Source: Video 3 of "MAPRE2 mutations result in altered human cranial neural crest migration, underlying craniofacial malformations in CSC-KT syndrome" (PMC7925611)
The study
The authors make human induced pluripotent stem cell lines with mutations in MAPRE2, a microtubule plus-end binding protein mutated in a syndrome with craniofacial malformations, plus matched control lines. They differentiate them into cranial neural crest cells and test the behaviour of these cells in culture and in chicken embryos.

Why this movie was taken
It belongs to the in vitro scratch assay. A monolayer on Matrigel was transfected with mRNA for H2B-mCherry (nuclei) and mClover3 (cytosol), then scratched the next day with a pipette tip. This single panel appears to be the nuclear channel, shown in orange; not every cell need be labelled. The empty vertical band at the start is the scratch. It is probably the wild-type BJ1 line, but the caption does not give the genotype. According to the methods, imaging began 3 h after scratching, every 10 min for 24 h; the file's frame count does not match this exactly. No clock or scale bar is visible in the frames supplied.

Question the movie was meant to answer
How do individual cranial neural crest cells move after the scratch, in which directions and how fast?

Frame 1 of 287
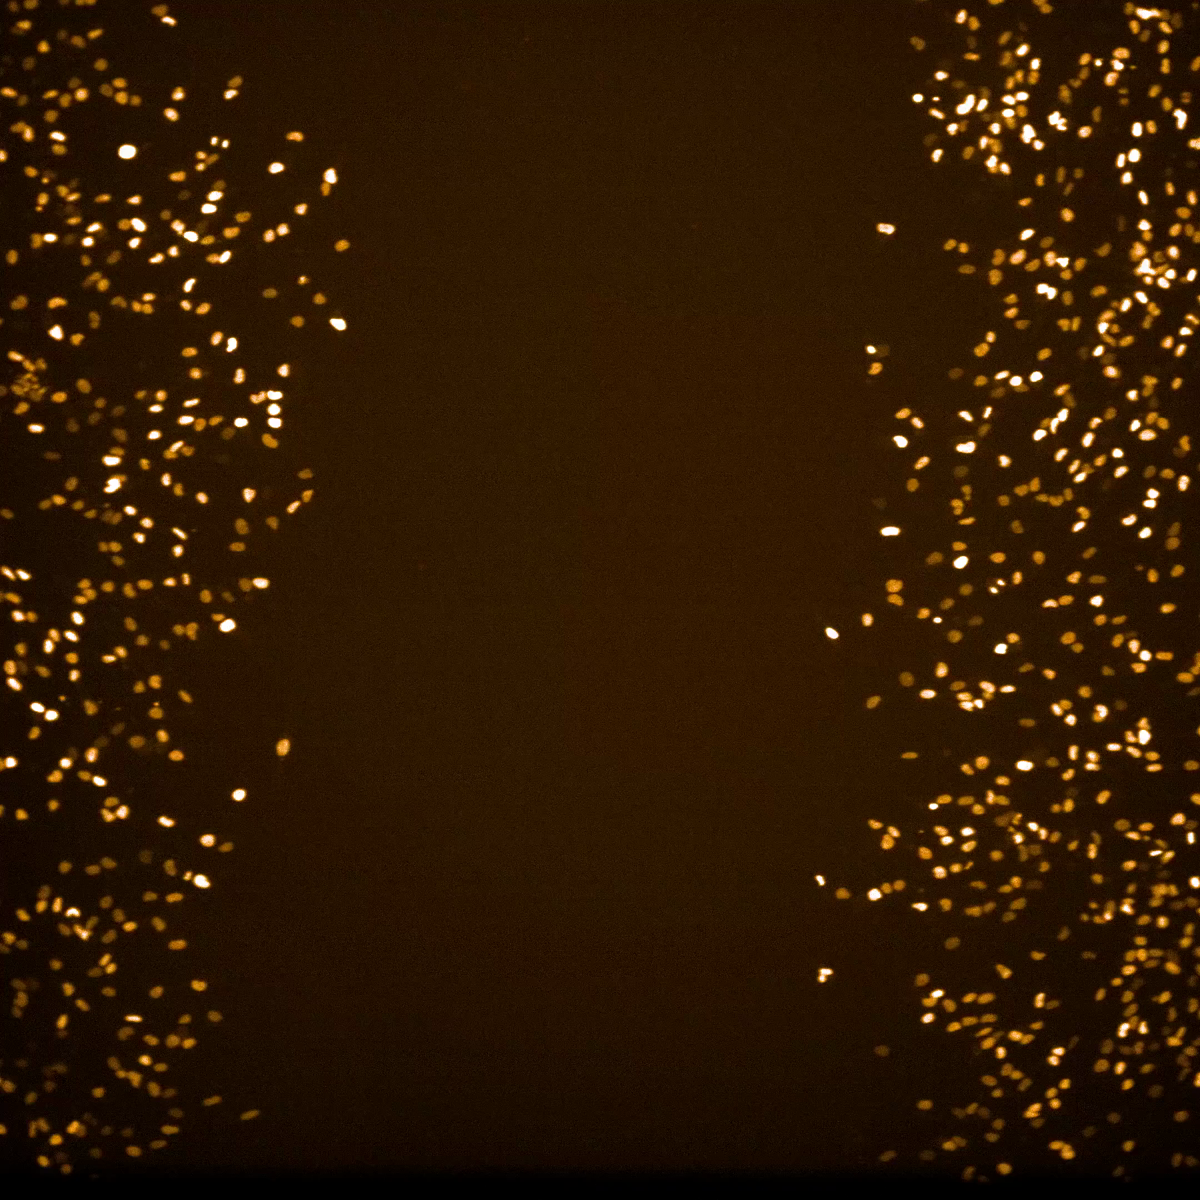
Human cranial neural crest cells border a freshly emptied strip of Matrigel, which gives those at the margins free space on one side and neighbours on the other. In the embryo, such cells leave the neural tube and migrate into the face, where they form much of its bone, cartilage and connective tissue. They crawl by extending actin-rich protrusions, gripping the matrix through integrin adhesions and releasing them at the rear. In other systems, contact makes neural crest cells retract and turn away from each other, which biases edge cells toward open space. MAPRE2 (EB2) rides growing microtubule ends and, in other cells, supports adhesion turnover (PMC10364419), so its loss could alter speed or persistence; this panel is probably the wild-type reference.

H2B-mCherry marks chromatin, so each spot reports a cell's position but not its protrusions. Its uneven brightness probably reflects mostly unequal mRNA uptake. The paper's brightfield movie of this same field shows unlabelled cells filling the spaces between nuclei, so both flanks are continuous layers and a sparsely labelled margin need not be a sparse one. The strip itself is bare. A few nuclei lie ahead of the ragged margins; in the companion movies they belong to spread cells with processes, probably early migrants if filming began 3 h after scratching, though the tip could have left some there. A single frame cannot show direction or speed.

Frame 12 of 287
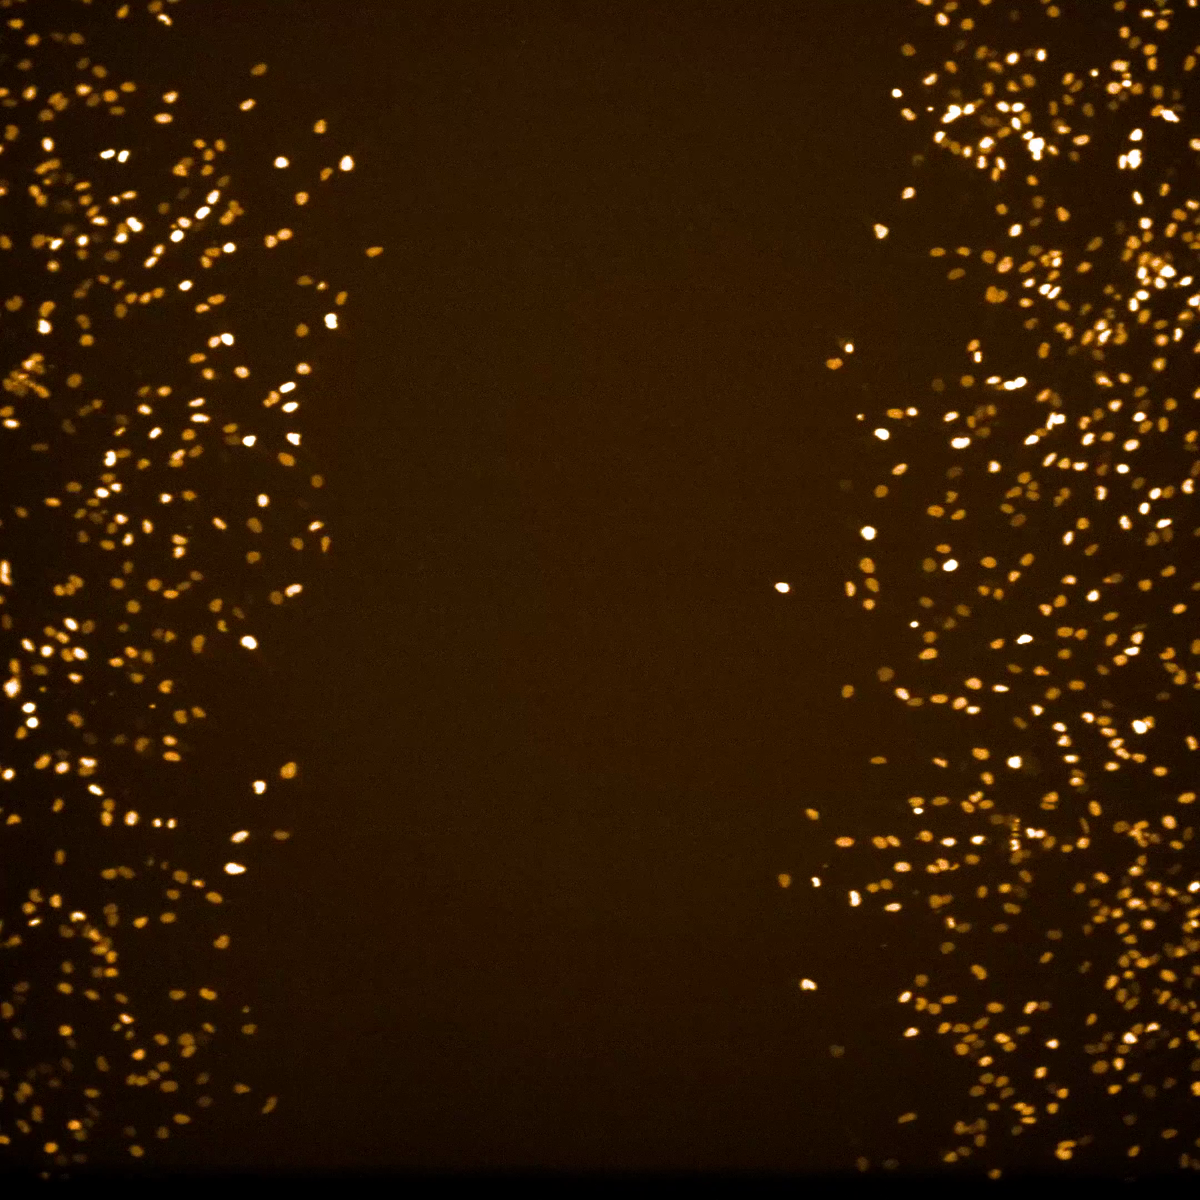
The cells at both margins have started crawling onto the bare Matrigel. Most edge nuclei shift gapward by about one to two nuclear lengths, a few by three or more, while some barely move. Nuclei deeper in the layer shift less and in mixed directions, which fits cells hemmed in by neighbours and lacking a free side.

One leader shows how changeable the heading is. It first travels mainly along the margin as a cell behind it closes in, then turns into the gap and pulls ahead while that follower stalls. In the cytosol movie of this field, clear space still separates their bodies as the leader begins to turn, and its rear end lies beside the follower only afterwards. Contact therefore probably did not start the turn, although a process too thin to see could have touched it.

Behind the opposite margin, a bright nucleus condenses and splits into a close pair, two daughters of a division. Migration still appears to be what moves the fronts. Each image is stored twice, so at the stated 10 min per image this step covers about an hour, and edge cells make roughly 1.5 nuclear lengths per hour; without a scale bar, absolute speed remains unknown.

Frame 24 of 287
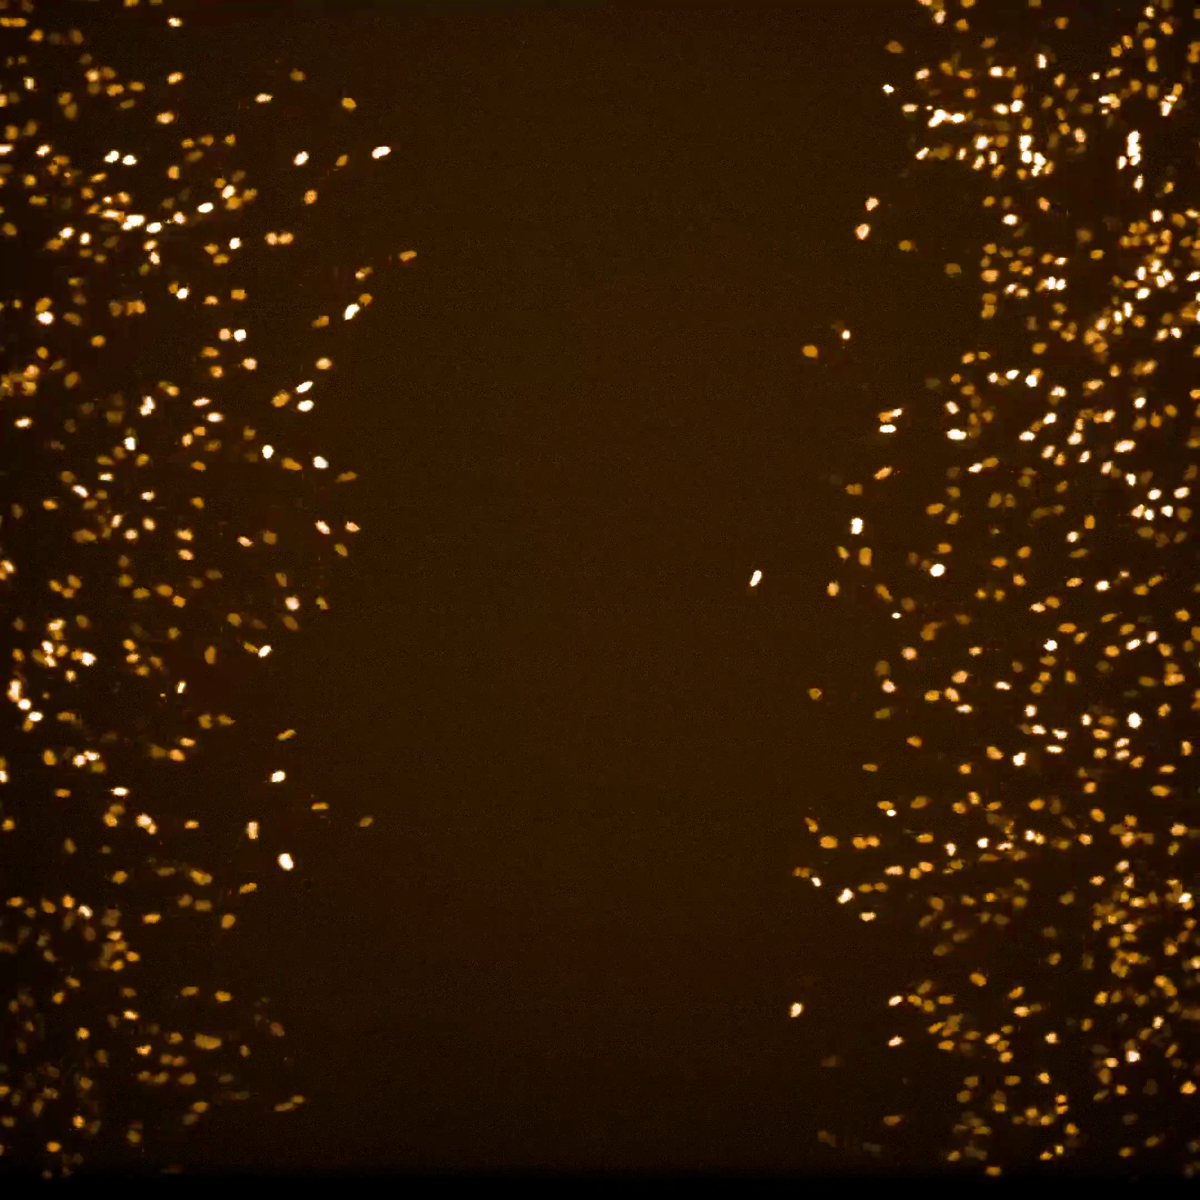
The cells keep invading the Matrigel, and open space biases their direction without dictating it. Most edge nuclei gain about one to two nuclear lengths gapward, some more, while deeper ones shift less. One faint leader covers roughly five or six in an hour, leaving its neighbours behind, so the cells at the very edge are loosening from one another. Such differences probably reflect how steadily each cell keeps one dominant protrusion and releases its rear adhesions.

Exceptions are informative. On the opposite side, one leader slides mostly along the margin, while another backs toward the layer despite free matrix ahead. On the fast leader's side, two nuclei come close, then separate: one turns along the edge and the other continues slowly gapward. The cytosol movie of this field shows these bodies and their processes touching before they part, around frame 20, which fits repulsion on contact, though one such case cannot exclude a coincidental turn. The overall bias could come from crowding behind, contact repulsion, or both.

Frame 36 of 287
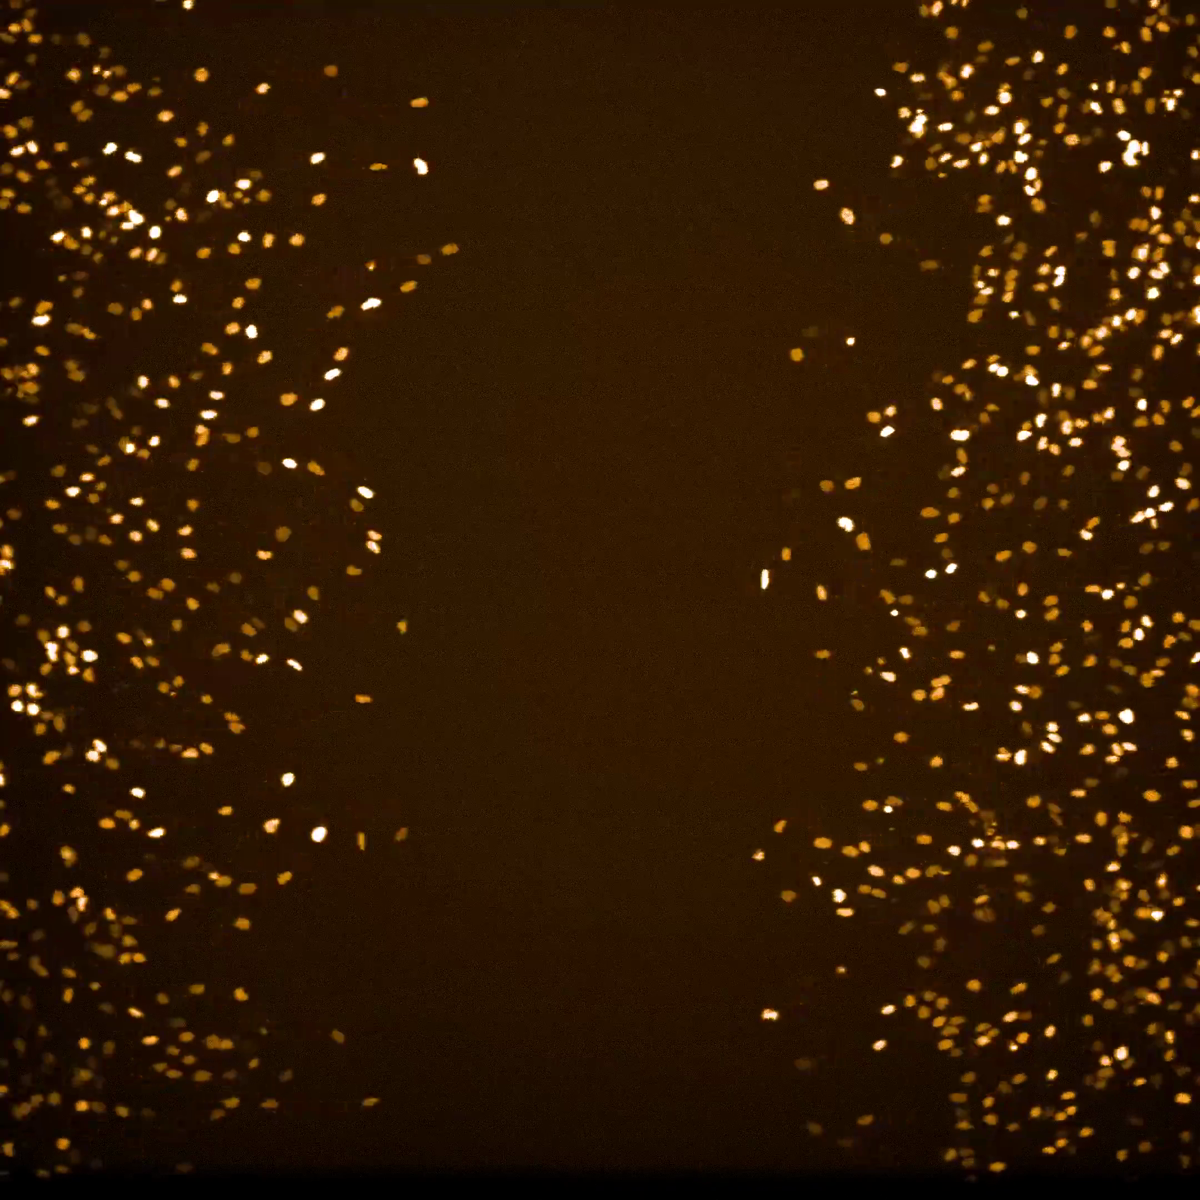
The cells keep invading the Matrigel, with the free space biasing their path and encounters between neighbours perhaps redirecting it. Most edge nuclei gain up to about three nuclear lengths and a few reach five, while the labelled fronts remain far apart.

The foremost bright leader of the denser margin loses ground: it drifts back toward the layer until an oncoming cell comes close, then reverses and moves along the margin with that cell turning after it. The cytosol movie of this field shows the two meeting end to end at about frame 32, just as the leader reverses, so contact-triggered repolarisation of the leader is likely. The initial retreat began before they met and needs another cause. The follower does not recoil, so contact can redirect cells without scattering them. Farther along, one of two neighbouring cells heads steadily into the gap; its partner lags, then turns to trail it at a distance, perhaps by chance or through shared bias.

Just behind this front, a large bright nucleus splits into two that move apart, strongly indicating mitosis. Cycling therefore continues alongside migration, but one division adds little to the advance. A compact signal that appears ahead of the margin and then vanishes is probably a loose or dying cell, not a migrant.

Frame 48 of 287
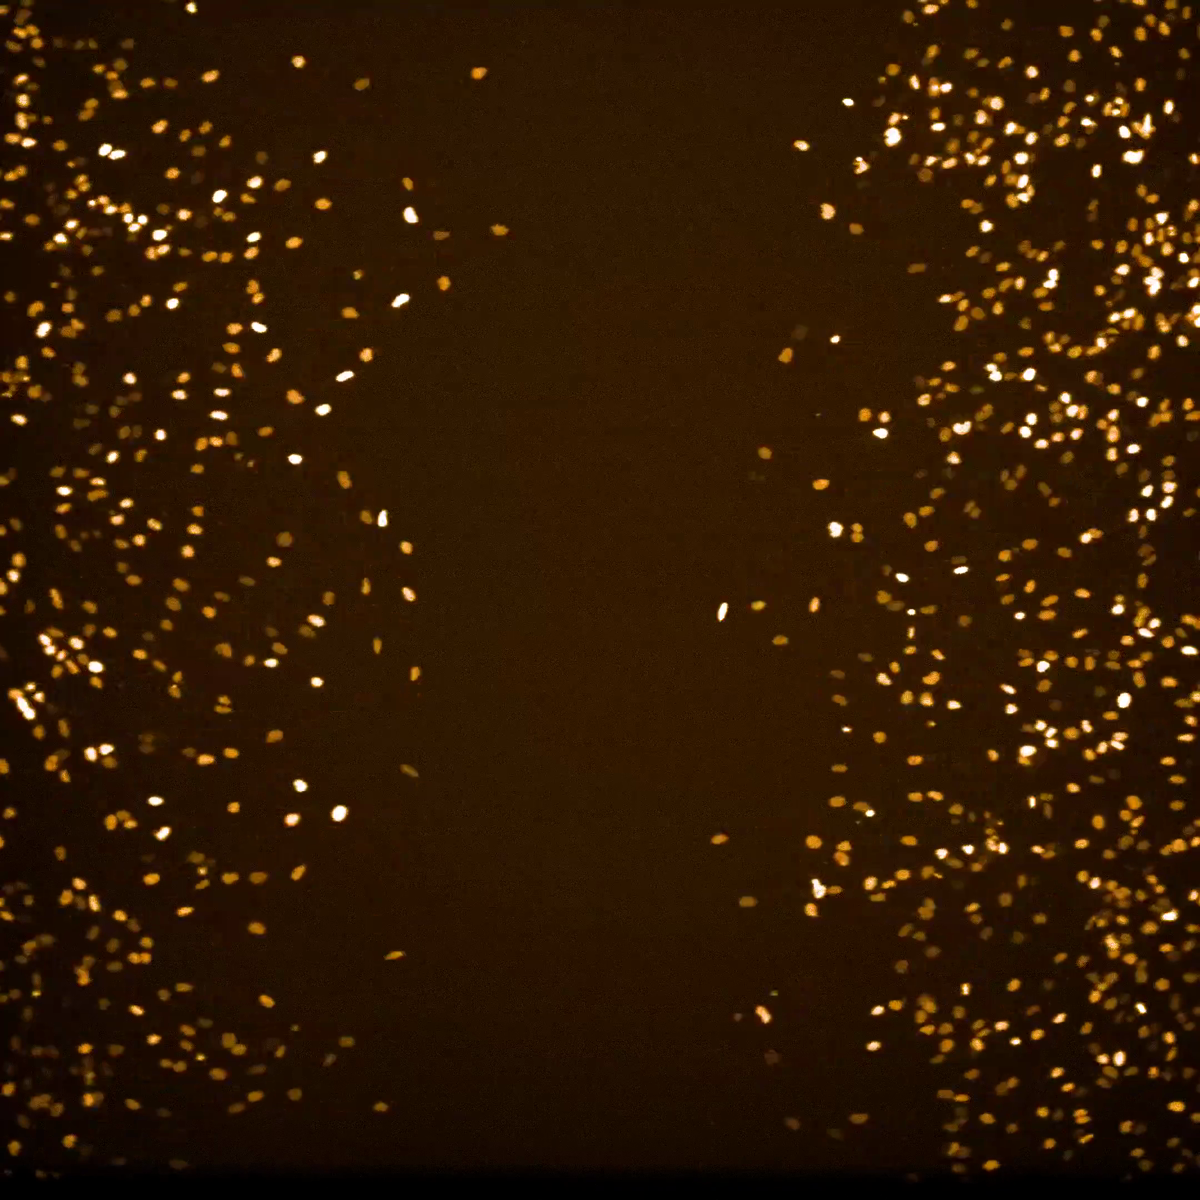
The cells keep spreading into the free Matrigel, and their turns suggest that encounters redirect them sideways as well as outward. On the sparser margin, two dim leaders come within about a nuclear length of each other, then part in opposite directions along the edge. The cytosol movie of this field shows their bodies close enough to touch around frames 36 to 40, and brightfield adds an unlabelled cell in the same encounter. This fits contact inhibition of locomotion, in which the cells would collapse their touching protrusions and build new ones elsewhere, but the nuclei alone had hidden one of the participants.

On the denser margin, the bright leader first continues along the edge, then turns into the gap and gains about three nuclear lengths. Its follower makes the same turn and keeps a similar spacing, so this pair stays coordinated without scattering, perhaps by brief contact or a shared bias toward open space.

Several other front nuclei gain two to five lengths, although about one is typical, and one bright leader on the sparser margin slides mainly along it. Displacement into the gap alone would therefore underestimate how far such cells crawl.

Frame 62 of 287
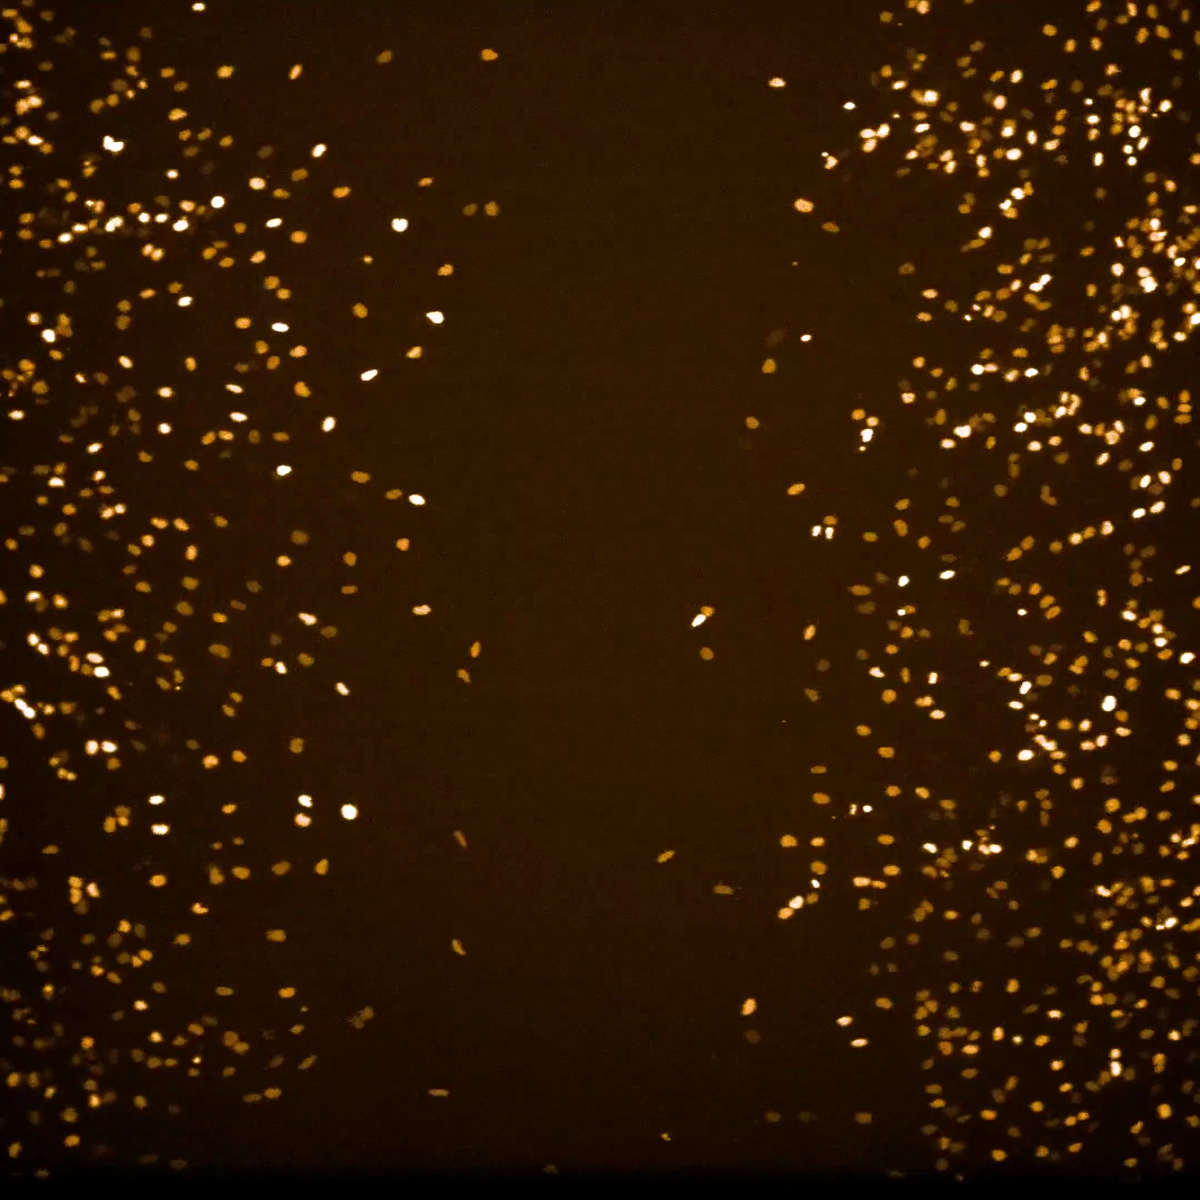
The cells' advance is episodic: some leaders pause long enough for followers to reach them. On the denser margin, the bright leader first slides along the edge, then swings back and slightly into the gap while its follower and another cell draw up, ending with the two nuclei almost touching. The cytosol movie of this field shows the leader and follower already overlapping for at least 40 minutes without scattering. On the sparser margin, the foremost upper nucleus stalls and a trailing nucleus closes to about one length; brightfield shows an unlabelled cell dividing between them, so more than two cells meet there. Contact inhibition may need longer, or these cells may tolerate contact.

Isolated cells pause too. A faint leader on the denser side gains about three lengths, then nearly stops with free matrix ahead, so crowding cannot be the only brake; its dominant protrusion or adhesion turnover probably fluctuated.

A bright cell at the denser margin condenses its chromatin and splits by frame 60, so proliferation has reached the front itself. Several sparse leaders opposite gain three to five lengths, one moving obliquely. The space between the foremost labelled nuclei has shrunk to about half its starting width, but the two populations have not met.

